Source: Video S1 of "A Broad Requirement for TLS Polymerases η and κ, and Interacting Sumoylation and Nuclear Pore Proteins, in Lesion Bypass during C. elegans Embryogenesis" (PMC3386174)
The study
The authors examine C. elegans lacking the translesion synthesis polymerases POLH-1 (Polη) or POLK-1 (Polκ), which can copy past damaged DNA, and test how germ cells, embryos and larvae cope with damaging agents, including UV, γ-irradiation, cisplatin and the methylating chemical MMS.

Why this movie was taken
It belongs to experiments timing the first cell cycle of polk-1 embryos with and without MMS. The embryo filmed carries polk-1(lf29), a premature stop that truncates the protein. The caption mentions no treatment, so this appears to be the untreated counterpart of Video S2, whose mother was kept on MMS for 24 h. Single panel, greyscale transmitted light (it looks like DIC, but the paper does not say), with no fluorescent marker. The printed clock runs from 0 to about 8 min 15 s over 101 frames, about 5 s apart. No scale bar is visible in the frames supplied.

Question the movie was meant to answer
How does the first cell cycle proceed in an embryo without POLK-1, and how long does it take?

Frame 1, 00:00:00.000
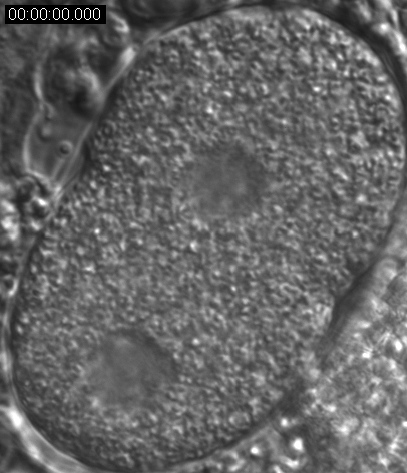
The one-cell *C. elegans* embryo packs its cytoplasm with yolk granules and lipid droplets that scatter light, while nuclei, centrosomes and spindles exclude them and so appear smooth. After fertilization, the oocyte and sperm pronuclei each replicate their DNA. The oocyte pronucleus normally travels along microtubules from sperm-derived centrosomes to meet the sperm pronucleus in the posterior half. The pair then centres and rotates, the envelopes break down, and the spindle shifts posteriorly so that division is unequal.

This embryo lacks full-length POLK-1, which can copy past damaged bases. If undamaged DNA also needed it, stalled forks could engage the ATL-1/CHK-1 checkpoint and delay mitosis. With no MMS mentioned, the movie serves as a baseline.

The embryo is still undivided and most likely in pronuclear migration, because two well-separated, rounded clear zones each have the size expected of a pronucleus. The one nearer an end is probably the sperm pronucleus, marking the posterior, and the more central one the incoming oocyte pronucleus. Anaphase spindle poles could sit similarly far apart, but granules fill the space between these zones, where a spindle midzone should exclude them. The shallow waist could be pseudocleavage or pressure from the surrounding tissue, which is probably maternal.

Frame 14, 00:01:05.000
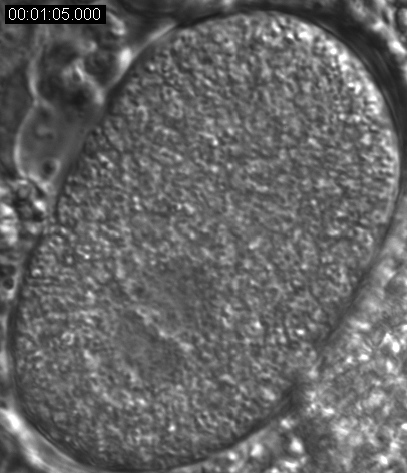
The oocyte pronucleus has reached the sperm pronucleus, confirming that these are pronuclei, not anaphase spindle poles. It passes mid-embryo by 0:15–0:20 and covers about a fifth of the egg's length in the first 25 s, while the sperm pronucleus shifts only slightly inward. Such directed, one-sided travel fits dynein carrying the oocyte pronucleus toward microtubule minus ends at the sperm centrosomes, as in wild type, although the microtubules are unseen here.

The two touch at about 0:30, and by 0:35 they press together along a straight boundary, their contents still separate; little further approach follows. Both look fainter at 1:05, but the boundary persists, so a focus shift is likelier than envelope breakdown.

The waist relaxes on one side, as expected if actomyosin pseudocleavage is regressing; the remaining dent may be a neighbour's pressure. Loss of full-length POLK-1 has not prevented migration or meeting. That says little about replication, because even strong replication stress leaves migration on time and instead lengthens the wait between meeting and envelope breakdown (PMC5058509).

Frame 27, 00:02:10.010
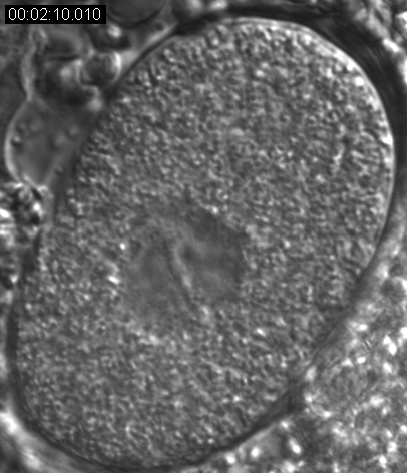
The joined pronuclei are now centring and rotating as one unit, which prepares the first spindle to form along the embryo's long axis. The pair moves steadily from the posterior toward the middle, covering about a seventh of the egg's length in this minute. Their shared boundary starts nearly crosswise at 1:10, is already tilted at 1:25–1:30, wavers, and by 2:05–2:10 has turned about 45° toward the long axis, half of the quarter-turn that wild-type pronuclei make. In wild type, centrosomes sit at the ends of this boundary, and dynein pulling on their microtubules helps centre and turn the complex; that probably applies here, though none is resolved.

The sharp boundary at 1:25 and 2:00 confirms that the earlier fading was focus, not envelope breakdown. By 2:00–2:10 the oocyte pronucleus, even inside at 1:25, looks mottled and its outline less smooth, perhaps from condensing chromosomes, though focus contributes. The persisting boundary gives no clear sign of breakdown, so mitotic entry, the step a replication checkpoint would delay, cannot yet be timed.

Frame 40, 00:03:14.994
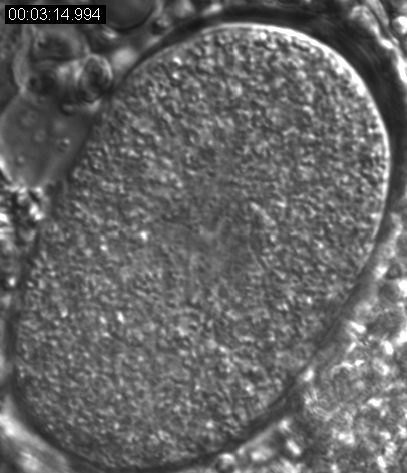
The embryo has most likely entered mitosis, with its pronuclear envelopes breaking down as the pair reaches mid-embryo. The shared boundary is still sharp at 2:20, breaks up at 2:30–2:40 and is gone by 2:45, leaving one common clear area. This area keeps nearly its full size until about 3:10, then begins to shrink as granular cytoplasm fills in. The boundary does not return, unlike after the earlier focus-related fading, although a focus shift may hasten the final loss.

In wild type, CDK-1 and PLK-1 help disassemble nuclear pores and lamina, and the membranes between the two chromosome sets open, while envelope remnants stay around the young spindle until anaphase (PMC10355831). Such remnants could keep granules out after breakdown. The small, bright V-shaped structure at 3:15 could be chromosomes or leftover envelope. Rotation looked incomplete when the boundary was last clear, and no spindle is yet distinct.

Breakdown comes roughly two minutes after pronuclear contact at about 0:30, and less than 2.5 minutes after the oocyte pronucleus passed mid-embryo. Unstressed wild-type embryos took about 300 s for the latter interval in another study, and about 1,400 s under hydroxyurea (PMC5058509). So without full-length POLK-1 there is no large checkpoint delay here, although recording conditions differ.

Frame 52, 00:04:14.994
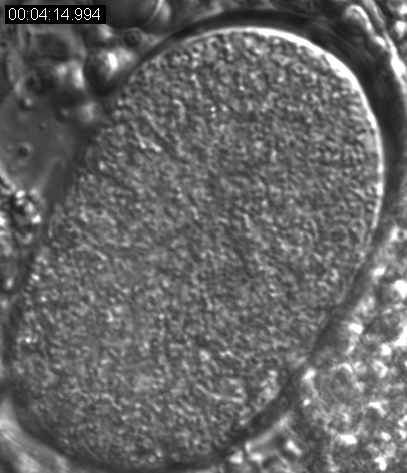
The embryo is still undivided and is probably assembling its first spindle, though that step is mostly hidden here. The clear patch of the former pronuclei shrinks quickly after 3:15 and is gone by about 3:40. The V-shaped structure gives way to a compact bright spot that holds its place inside the patch until about 3:45 while granules shift around it. It may be chromosomes gathering, but a single trapped granule is equally possible. Loss of the patch fits the earlier reading of envelope breakdown. However, yolk granules now fill mid-embryo almost evenly, where a spindle would normally exclude them. The neighbouring maternal structures also change appearance, so the focal plane has probably drifted off the spindle. The missing clear zone is therefore not evidence of spindle failure.

In wild type, this period is prometaphase to metaphase: centrosomal microtubules capture the holocentric chromosomes along their length, and the spindle checkpoint restrains APC/C until they attach. Chromosomes align about 115 s after envelope breakdown in one wild-type series (PMC11022077), close to the present moment.

No ingressing furrow is visible, as expected before anaphase, and the flattened flank still fits a neighbour's pressure. Nothing here shows whether loss of POLK-1 changes mitotic timing.

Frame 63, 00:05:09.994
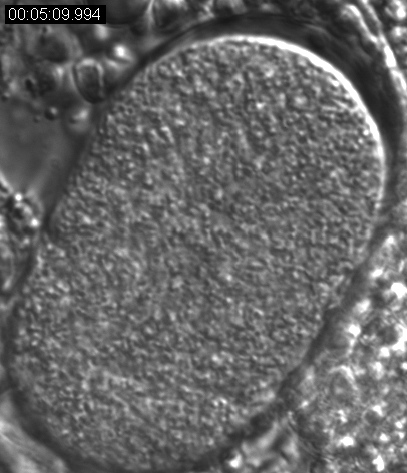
The embryo is still undivided and is probably in metaphase or near anaphase onset, judging by the time since envelope breakdown, because the spindle stays hidden among evenly spread granules. Roughly 2.5 minutes have passed, whereas wild-type embryos in one series began cortical contraction about 244 s after breakdown (PMC11022077), so a furrow now would be early.

One flank is nevertheless indenting near mid-length. It is nearly straight at 4:15, and a small notch appears by about 4:50, staying shallow through 5:10, only a few hundredths of the cell's width. The opposite flank shows no match. The notch could be a first, weak equatorial contraction: in this zygote, RHO-1 is activated through ECT-2 by centralspindlin together with a parallel NOP-1 pathway (PMC5627578). Maternal structures touch the flank at the same place, so their pressure is an equally good explanation. A real contractile ring should go on tightening.

The presumed anterior end, opposite the sperm pronucleus's side, has also been drawing inward slowly since about 4:30, partly with a general drift of the surroundings.

No separating chromosomes are resolved, so nothing here times anaphase without full-length POLK-1.

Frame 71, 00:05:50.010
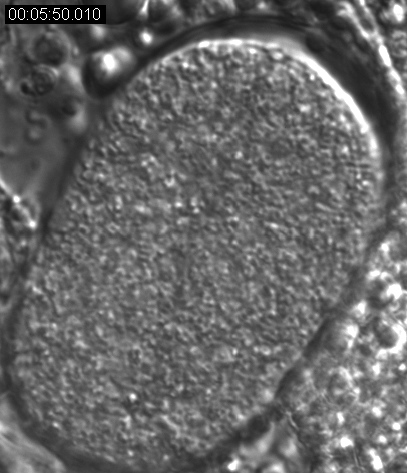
The embryo is still undivided, and its flank notch has relaxed instead of deepening. The notch persists until about 5:25–5:45, wavering in strength, and leaves that side almost straight by 5:50. A normal actomyosin ring keeps tightening, so the dent was either a brief, unstable contraction or a neighbour's pressure. The adjoining maternal structures change appearance too, so focus may contribute.

The presumed anterior end continues to draw inward, a little faster than before, and its surface flattens slightly after about 5:35, leaving a pale crescent beside the eggshell. The surroundings drift the same way, but less. This could be cortical contraction, or cytoplasm shifting as the cell changes shape around anaphase, though focus may contribute.

A little over three minutes have now passed since envelope breakdown, when a wild-type embryo would be near or in anaphase and would still be expected to lack a furrow (PMC11022077). The undivided state is therefore no sign of delay. Granules still fill mid-embryo, so neither spindle nor chromosomes are visible, and the length of mitosis without full-length POLK-1 remains open.

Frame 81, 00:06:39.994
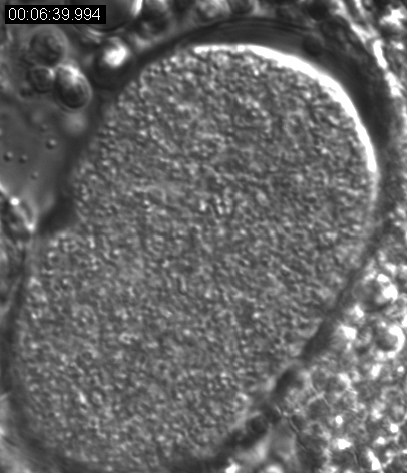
The embryo has probably begun cytokinesis. After being almost straight at 5:50, one flank dents faintly again at about 6:00–6:15, smooths, darkens near mid-length by 6:25–6:30, and by 6:40 folds inward between two rounded shoulders. This is essentially the place where the earlier notch formed and relaxed, so that notch may have been an unstable early contraction at the future division site; maternal structures touching the same spot could also explain it. The opposite flank shows no matching fold, so the ring, if this is one, is closing from one side, as is common in wild type, where anillin helps bias myosin around the ring (PMC12013513).

The cell surface at the presumed anterior end remains drawn back from its original position, and the pale crescent thickens. A cell tightening its cortex and rounding as it starts to divide would do both. Because the flank has dented and relaxed before, only continued deepening will confirm a furrow.

Granules still hide any spindle, leaving anaphase inferred. If the furrow is real, it begins roughly 3.5–4 minutes after envelope breakdown, close to the 244 s average from breakdown to cortical contraction in one wild-type series (PMC11022077). That argues against a long mitotic arrest without full-length POLK-1, but not a small delay.

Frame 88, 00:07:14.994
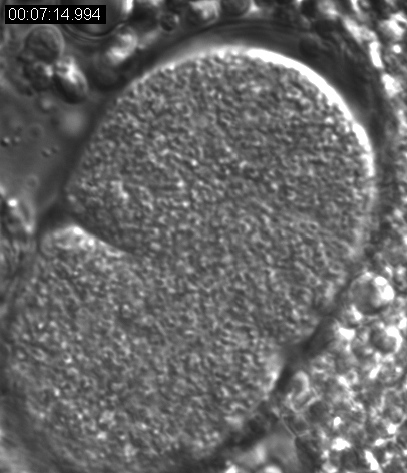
The embryo is now in cytokinesis: the fold has deepened steadily into a true cleavage furrow. It is a shallow notch at 6:40, becomes a sharp cleft by 7:00, and then extends inward as a thin boundary crossing roughly a third of the cell by 7:15. The two new cell surfaces already lie almost against each other behind its tip. A neighbour's pressure would not readily draw in such a narrow membrane fold, so an actomyosin ring is probably constricting, with non-muscle myosin NMY-2 driving it as in wild type.

Closure remains strongly one-sided. By 7:05–7:15 the opposite flank also dents, roughly in line with the furrow, perhaps the ring's other side, though maternal tissue abuts it there. Meanwhile the presumed anterior end loses its smooth curve: it forms a corner and flatter faces at about 6:50–7:05, then rounds again by 7:15, probably a brief cortical deformation as the equator tightens.

Furrowing implies that anaphase has begun, although no chromosomes are visible. The estimated 3.5–4 minutes from envelope breakdown to furrow onset is now more secure, so without full-length POLK-1 mitosis proceeds without prolonged arrest; a small delay still needs wild-type comparison under the same conditions.

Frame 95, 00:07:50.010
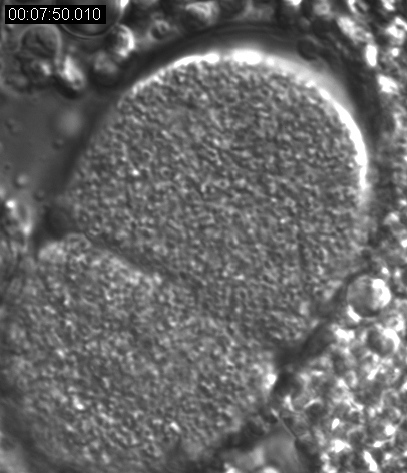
The contractile ring is cutting through the embryo, and two daughter cells are taking shape. The furrow's tip advances fairly steadily from about a third of the way across the cell to about half by 7:50, leaving apposed new membranes behind it. It is heading for the dent on the opposite flank, which persists and darkens. This supports that dent as the ring's other side, though contact with maternal tissue remains an alternative. Ingression is still strongly asymmetric.

The far end of the presumed anterior daughter deforms again, more strongly than at 6:50–7:05: it flattens into facets and a shoulder around 7:30–7:40, then rounds by 7:45–7:50 with a pale, granule-poor rim beneath its surface. Neighbouring maternal structures change little, so this is probably real. Polar actomyosin contraction, a shallow bleb as cytoplasm refills the end, or pressure from the constricting equator could cause it; a tilted surface could also give a pale rim.

No re-forming nuclei are visible, so chromosome segregation cannot be judged. Without full-length POLK-1, cytokinesis continues without visible stalling, although it is not yet complete.

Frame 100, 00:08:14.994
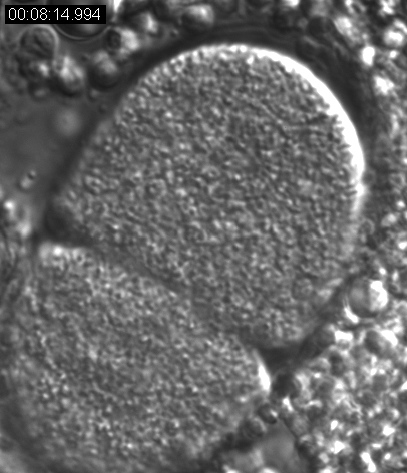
The first cleavage is nearly complete, dividing the embryo into two cells. The boundary, about half way at 7:50, now runs across almost the whole embryo, though faintly near its far end. The dent on the opposite flank opens into a clear cleft from about 7:55 and aligns with the boundary, with rounded cell shoulders on either side. This confirms the dent as the ring's other side rather than maternal pressure alone. Whether a cytoplasmic bridge remains cannot be seen; in wild type, the ring closes onto the spindle midbody and abscission follows later.

The far end of the presumed anterior daughter forms another corner and flat facet around 8:00–8:05, then rounds again, the third such episode during cleavage. Transient polar contractility is a likely cause.

No daughter nuclei are resolved, leaving chromosome segregation unjudged. Without full-length POLK-1, the embryo takes roughly 7 min 45 s from pronuclear contact at about 0:30 to near-complete cleavage, with no obvious arrest. Recording began after much of interphase, so the full cycle is untimed, and a modest delay needs wild-type embryos filmed under the same conditions.

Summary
After fertilization, the pronuclei replicate their DNA and join. In wild type, microtubules and dynein bring them together, and a spindle then tells the cortex where to build its contractile ring. Here the presumed oocyte pronucleus crosses to the sperm pronucleus at the likely posterior, touching it at about 0:30. The pair centres and turns about halfway toward the long axis until about 2:20. Its shared boundary breaks up from 2:30 and is gone by 2:45, most likely as the envelopes break down; the common clear area keeps its size until about 3:10 and is lost by about 3:40. Spindle assembly and anaphase are never resolved. A shallow flank dent appears from 4:50 to about 5:45 and briefly again at 6:00–6:15. The lasting furrow starts at the same place around 6:25–6:40, crosses a third of the cell by 7:15, reaches about half way by 7:50 and nearly spans the embryo by 8:15. The opposite flank dents from about 7:05 and opens into a cleft at about 7:55. The anterior cell appears larger, as in normal asymmetric division, although the posterior end is partly out of view.

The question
The movie answers this partly. Without full-length POLK-1, the embryo passes through pronuclear meeting (0:30), likely envelope breakdown (2:30–2:45) and cleavage (6:25–8:15) in the usual order, without prolonged arrest. Meeting to breakdown takes about 2 min, breakdown to furrow onset roughly 3.5–4 min, and meeting to near-complete cleavage about 7 min 45 s. Replication stress in wild type leaves pronuclear migration on time but lengthens the wait between meeting and breakdown (PMC5058509), so the short wait here argues against a large checkpoint delay. Breakdown to furrow onset is close to a 244 s wild-type average (PMC11022077), though conditions may differ. By contrast, the MMS-exposed *polk-1* embryo of Video S2 already carries several furrows when its clip starts, and none divides it in over 4 min; its earlier timing is not filmed. The full cycle is untimed, because recording began with pronuclei already formed, and chromosome segregation is unseen. One embryo without a matched wild type cannot exclude a modest delay. In other work, worms lacking all translesion synthesis still reproduce (PMC7202663), consistent with POLK-1 mattering mainly when DNA is damaged.

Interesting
First, the furrow cuts in mainly from one flank. I am confident of the asymmetry in this plane. One-sided closure is normal in this zygote and depends on anillin (PMC12013513), so it is no sign of a POLK-1 defect; maternal tissue may still influence which side leads. Imaging NMY-2::GFP in three dimensions, with and without surrounding tissue, would separate these.

Second, the dent at 4:50–5:45 and 6:00–6:15 forms where the furrow later starts. It may be an early, unstable equatorial contraction, but maternal structures touch the same spot, so pressure or a focus change is equally possible. My confidence in the place is moderate and in the cause low. Labelled myosin, RHO-1 activity and spindle together would show whether the dent follows cortical activation and anaphase.

Third, the presumed anterior end forms brief facets three times during cleavage, mildly at 6:50–7:05 and then at 7:30–7:40 and 8:00–8:05. They probably reflect polar actomyosin contraction, which might balance pressure from the constricting equator. My confidence is moderate that the cell deforms and low on the cause. Polar myosin imaging or local laser cuts, compared with wild type, would test this and any link to POLK-1.

